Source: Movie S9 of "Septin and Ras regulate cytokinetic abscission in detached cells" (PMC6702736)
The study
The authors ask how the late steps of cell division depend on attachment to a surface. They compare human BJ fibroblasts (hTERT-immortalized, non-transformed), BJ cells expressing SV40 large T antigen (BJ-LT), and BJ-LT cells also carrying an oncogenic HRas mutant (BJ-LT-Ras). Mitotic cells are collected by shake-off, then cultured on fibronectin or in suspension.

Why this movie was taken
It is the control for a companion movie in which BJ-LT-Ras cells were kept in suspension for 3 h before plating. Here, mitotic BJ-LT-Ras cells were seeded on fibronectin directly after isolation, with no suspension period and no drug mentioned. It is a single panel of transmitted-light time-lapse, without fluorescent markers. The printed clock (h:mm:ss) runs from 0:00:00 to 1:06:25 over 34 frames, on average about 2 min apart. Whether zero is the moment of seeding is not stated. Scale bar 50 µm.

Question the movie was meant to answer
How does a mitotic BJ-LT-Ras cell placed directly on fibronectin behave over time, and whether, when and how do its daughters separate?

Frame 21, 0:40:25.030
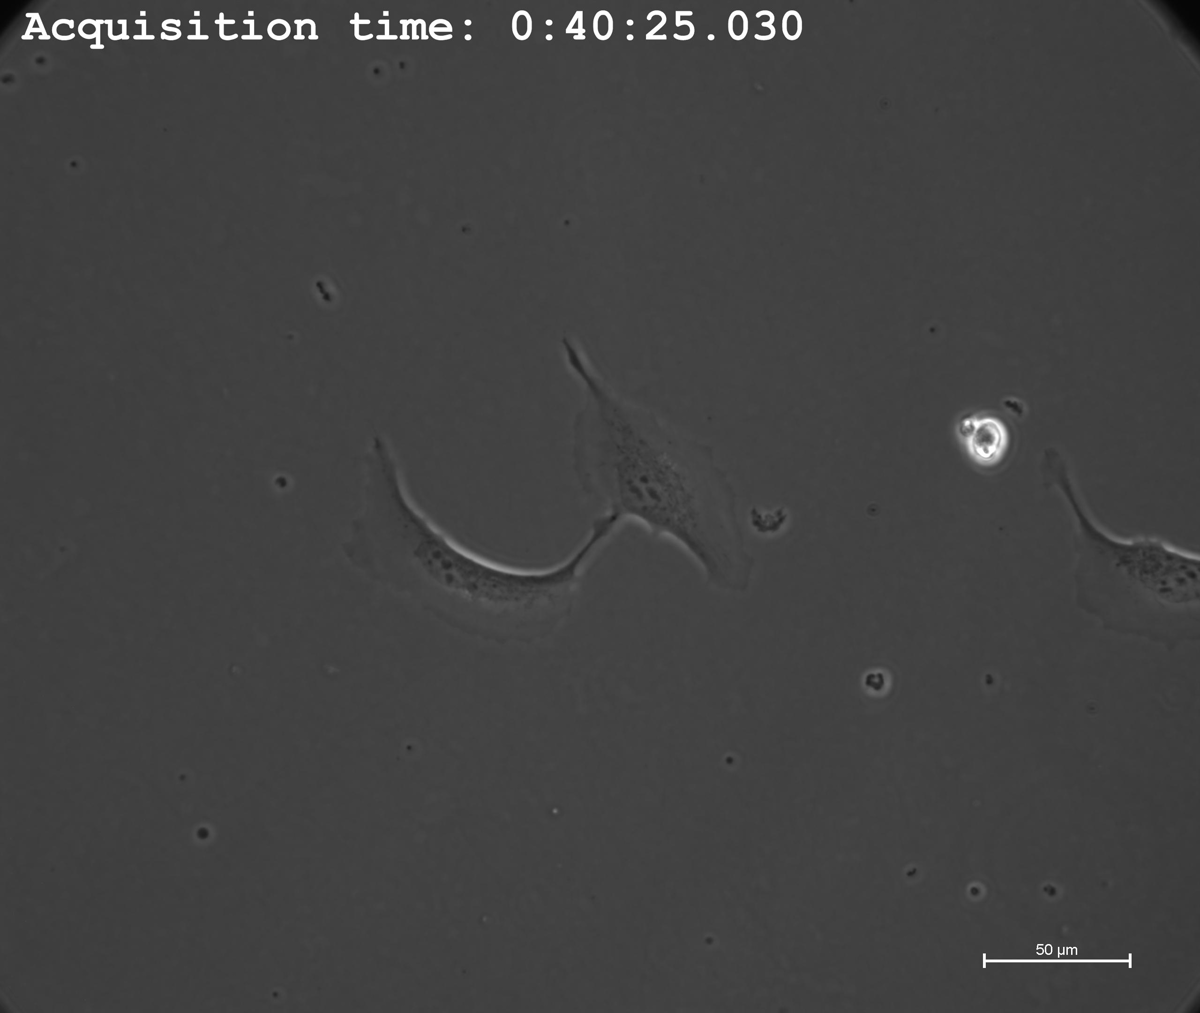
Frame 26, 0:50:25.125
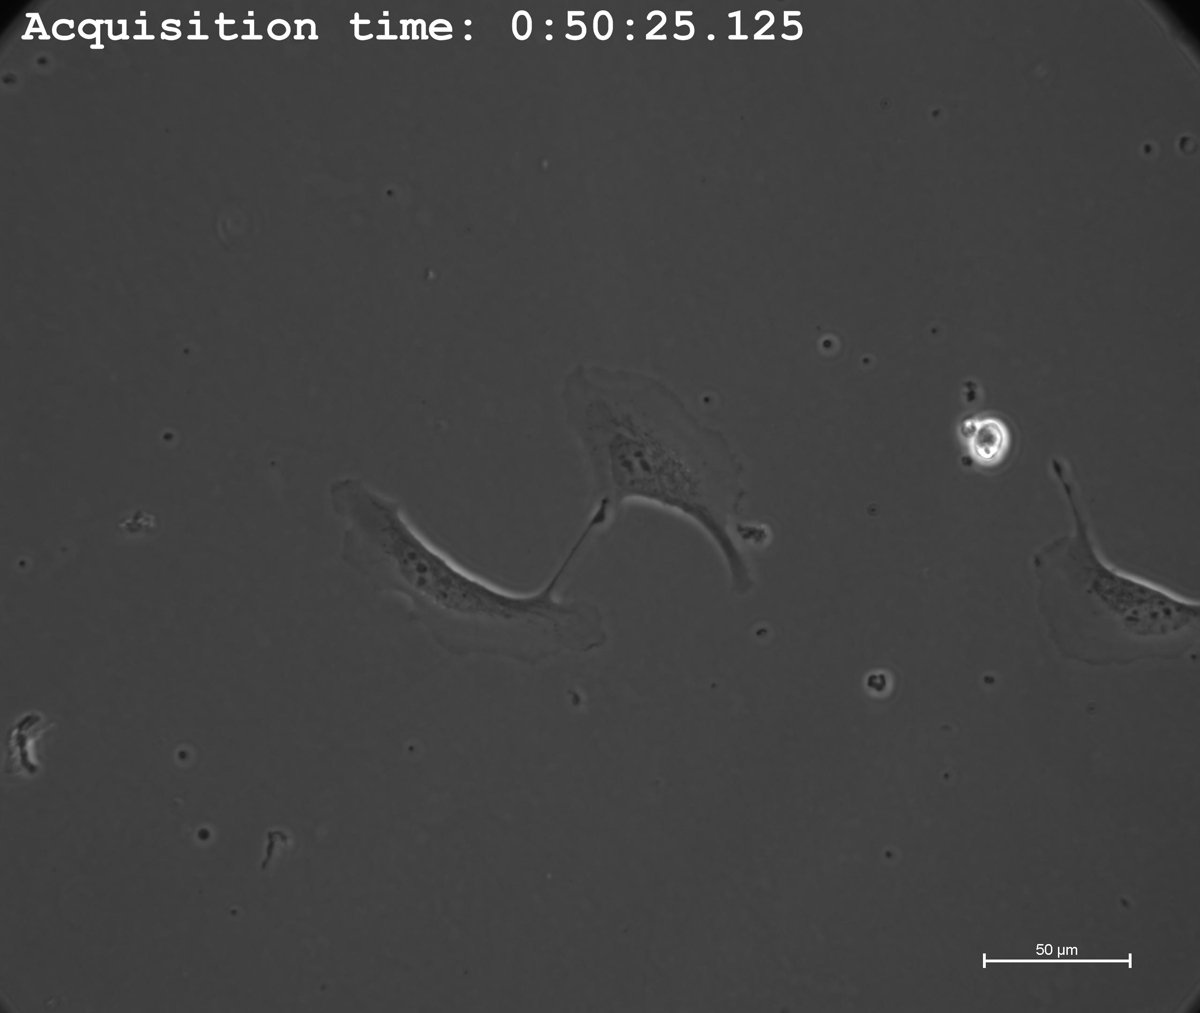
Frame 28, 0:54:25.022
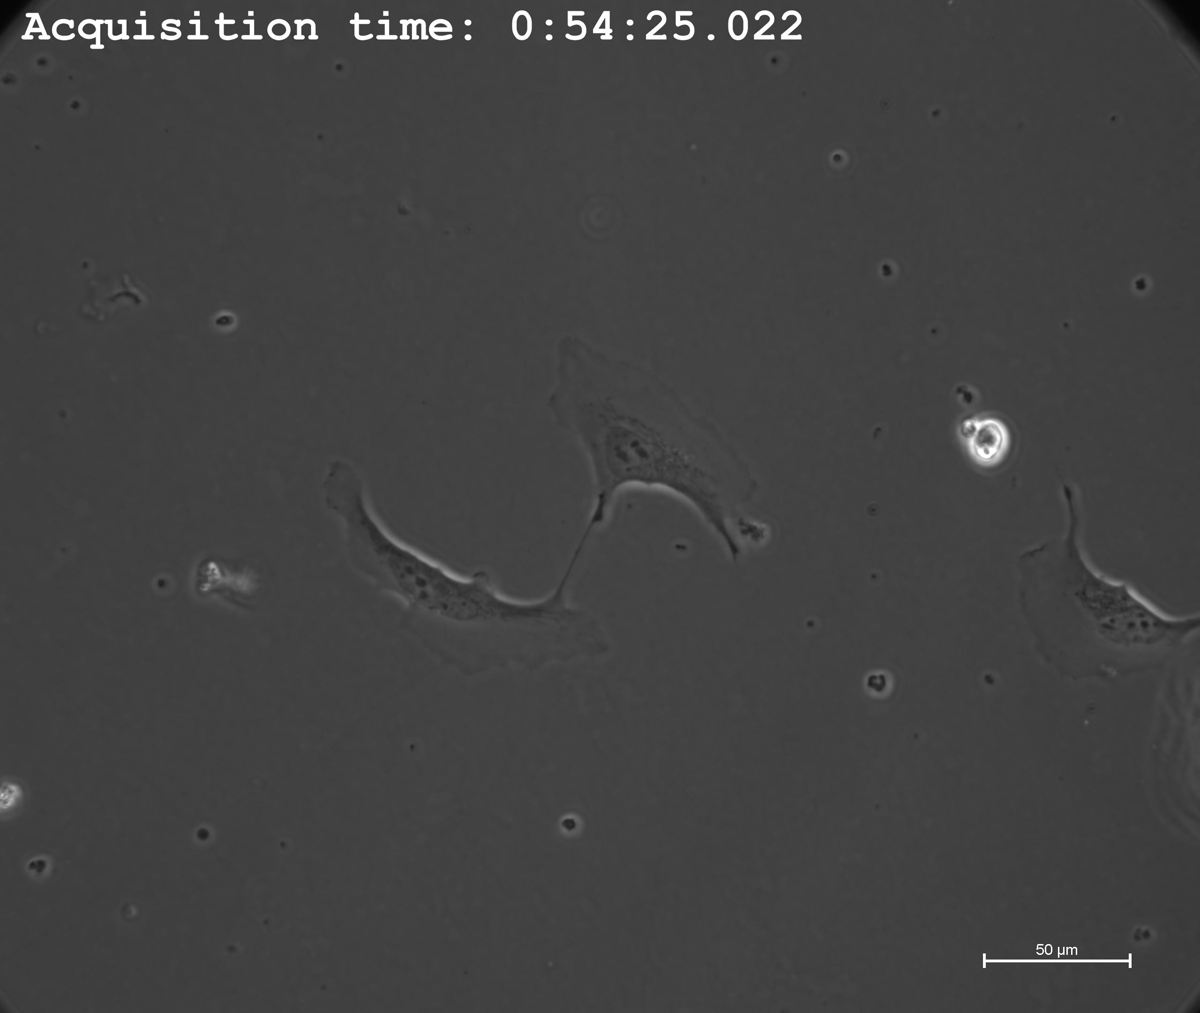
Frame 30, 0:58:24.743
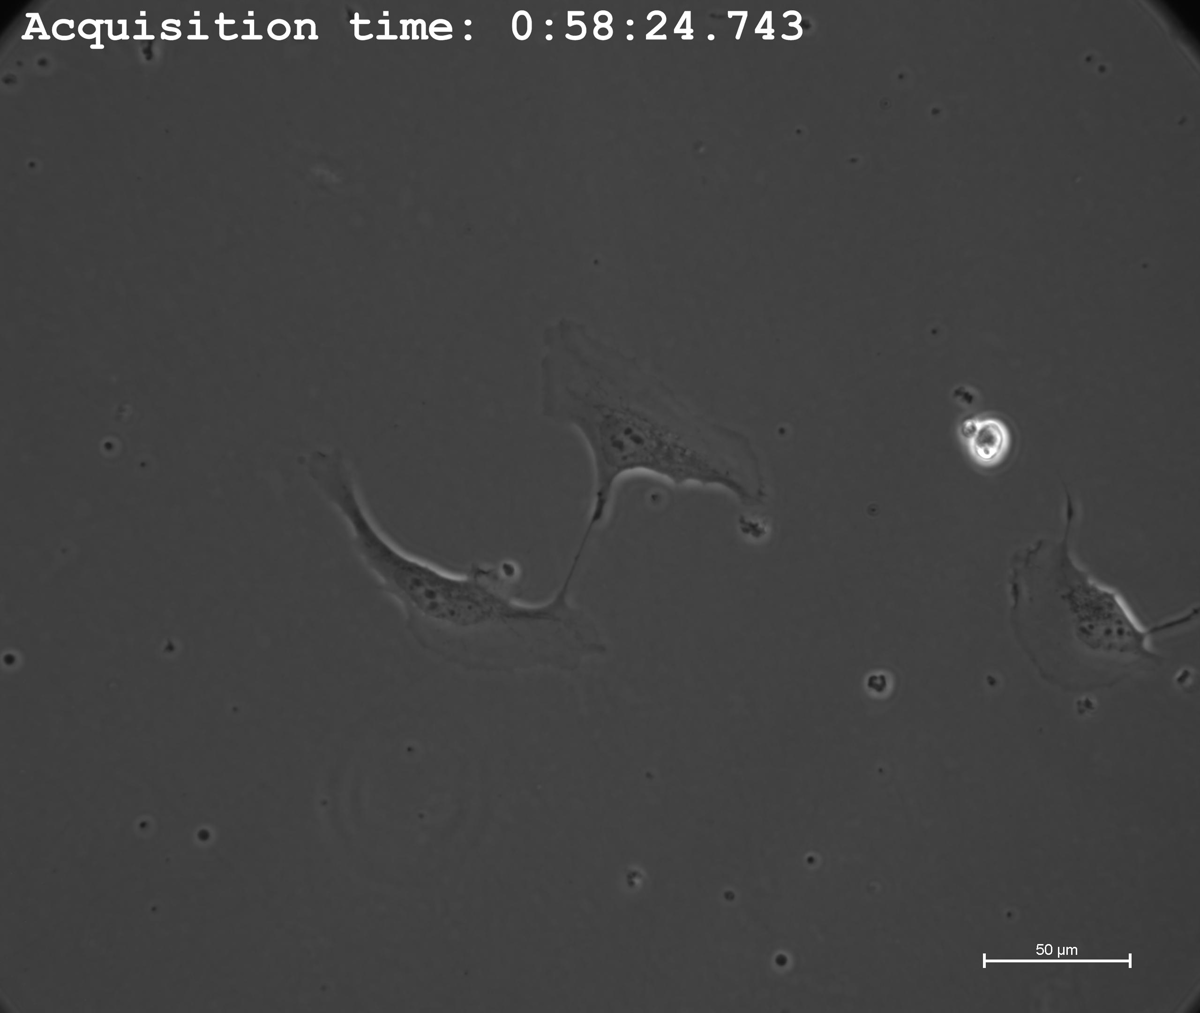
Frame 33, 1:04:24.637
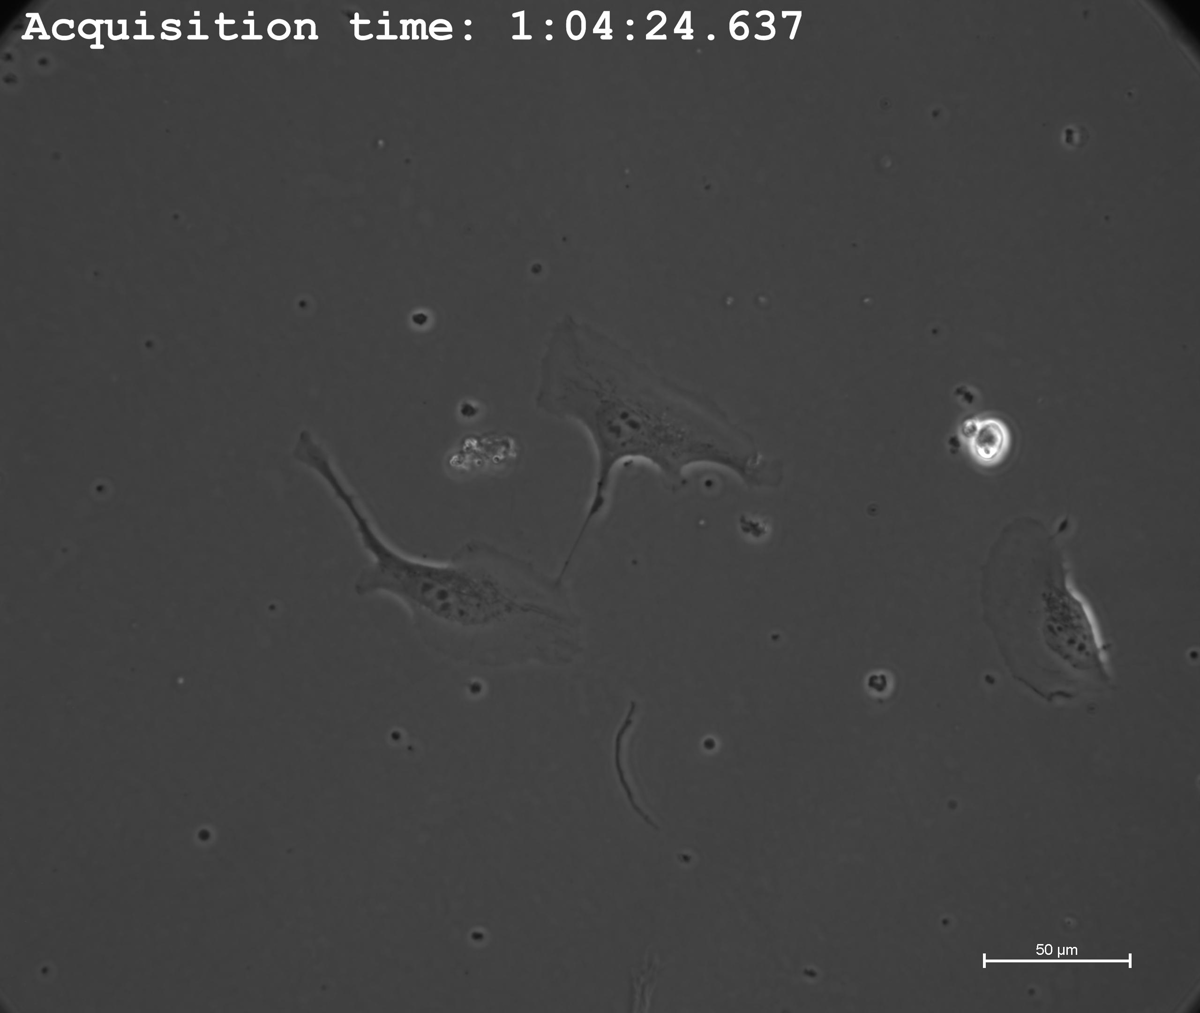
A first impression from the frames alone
The candidate midbody stays almost fixed over the substrate while both sisters move around it. Seen: from 0:40 to about 0:58 the bar and swelling hold their position to within a few µm, and they drift only several µm more by 1:06. Over the same time the larger sister's nucleus and facing edge move away by clearly more, so a taper pulls out above the bead. The thread below it swings to a steeper angle, roughly pivoting on the bead. A midbody hanging free between two pulling cells should follow the balance of their forces. A nearly fixed one suggests, as inference, that this part of the link is attached to fibronectin or to residual adhesions. That would explain three things: why thinning occurred mainly toward the smaller sister, why the larger sister's tail release hardly disturbed the thread, and why the thread might not recoil even if cut. It would also separate sister migration from bridge tension.

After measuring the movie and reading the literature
The bridge's dark bar is not pinned down
The dark bar on the bridge between two dividing cells looked pinned to the dish, but in this one pair it travels about 10 µm in 18 minutes, close to a weighted sum of the two sisters' movements, and only the swelling beside it pauses briefly.

Force, adhesion and height could not be tested: there is no cut, no marker and no depth in this phase-contrast movie. What follows is position, in one cell pair.

Two sister fibroblasts crawl apart on fibronectin, joined by a bridge with a dark bar, probably the midbody, and a swelling on its thread side. The first reader saw both stay almost still from 0:40 to 0:58 and inferred attachment to the dish.

With drift subtracted, the bar is not still. It travels 10.0 µm between frames 21 and 30, moving in 13 of 13 steps to frame 34. The larger sister's nucleus moves 18.8 µm by frame 30, the smaller's 10.3 µm. The larger sister does outrun the bar, a taper draws out above it, and the thread steepens from 39° to 22° before swinging back to 28°. The swelling is the part that looks pinned: about 6 µm over frames 22-30, but only 1.3 µm over frames 26-30.

The bar's path is close to 0.60 of the larger sister's displacement plus 0.20 of the smaller's, leaving 0.43 µm; a fixed bar leaves 8.7 µm. The rule predicts the second half from the first better than a fixed position or constant velocity, and random smooth paths seldom replace the smaller sister (0.12%). It is not unique, however: a simple curve in time with more parameters fits as well (0.38 µm), as do a few rotated or reversed versions of the smaller sister's path. The brief standstill has an ordinary account, because the sisters then move oppositely and their mean displacement is near zero. Yet the swelling itself does not follow the rule after frame 26, so brief drag there is not excluded.

Neither informative sister movie shows a fixed midbody (0 of 2). In S1 the bead wanders by up to 14 µm between compared frames, and a bend like the one here occurs on it. In S2 the bead moves 3.1 µm while sisters pull apart, then 5.5 µm in the interval in which the thread vanishes; a later 7.6 µm step without a thread means tail retraction could explain the jump.

The paper uses the movie for separation timing. Fig. 4a ends before this window, and Figs 1 and 3 show fixed cells without adhesion markers. Pulling daughters and bridge recoil are established; integrins are known at the furrow base. The fixed-midbody claim should be dropped; that sister movement carries the bar is likely but inferred.

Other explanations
1. Bar firmly attached to fibronectin: under 5%. Against: 10 µm of steady travel.

2. Brief or slipping adhesion, or drag, at the swelling at 0:50-1:00: about 15%, can coexist with the best explanation. For: 0.2 µm steps, hold-out result and near-zero or wrong-sign sister weights after frame 26; a 9-15° bend. Against: the sisters' mean motion is near zero then; 9-13° bends occur on S1's mobile bead; the swelling changes shape.

3. Bar carried by the upper sister's retracting edge alone: about 15%. For: upper-only fit leaves 1.5 µm; a lower-sister contribution is not unique. Against: adding the lower sister brings 0.43 µm and random paths rarely match it.

4. Stage drift or tracking error: under 2%; drift of about 0.9 µm or less was subtracted.

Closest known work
PMC9730121 (passages read), the nearest: review; daughters pull on the bridge with nN forces, laser-cut bridges recoil. Same: a bridge held between two pulling cells. Different: no midbody tracks against sister displacement in the passages read. What is left as new: only this descriptive track of one pair.

PMC5823655 (passages read): same group; migration tension ruptures bridges lacking midbody proteins on fibronectin. Different: no midbody, no tracking in the passages read.

PMC3742740 (passages read): α5β1-integrin and ZO-1 at the cleavage-furrow base are needed for cytokinesis on fibronectin; furrow stage, not a late bridge anchor.

PMC5058720 (abstract opening only): integrin signalling to the midbody, not physical anchoring.

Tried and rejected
Bend at the swelling as a sign of an anchor: 9-15° here, 9-13° on S1's mobile bead at frames 23-27, 2-4° at three other S1 frames; two S1 frames gave 65° and 41° with a very weak left arm and were not used.

Step-by-step velocity regression: too noisy.

S2 thread loss as a natural cut: weakened, because the bead also moves 7.6 µm two frames later without any thread.

Some drift candidates rejected: two dots stay almost fixed in the camera frame (probably dust), the field corner does not follow the settled objects, other debris is unstable.

S2 nucleus tracking before frame 23 failed and was not used. S1 sisters were not tracked, so the two-sister rule was not tested there. S1 and S2 bead positions start from hand-read seeds; S2's were then snapped to the local dark minimum.

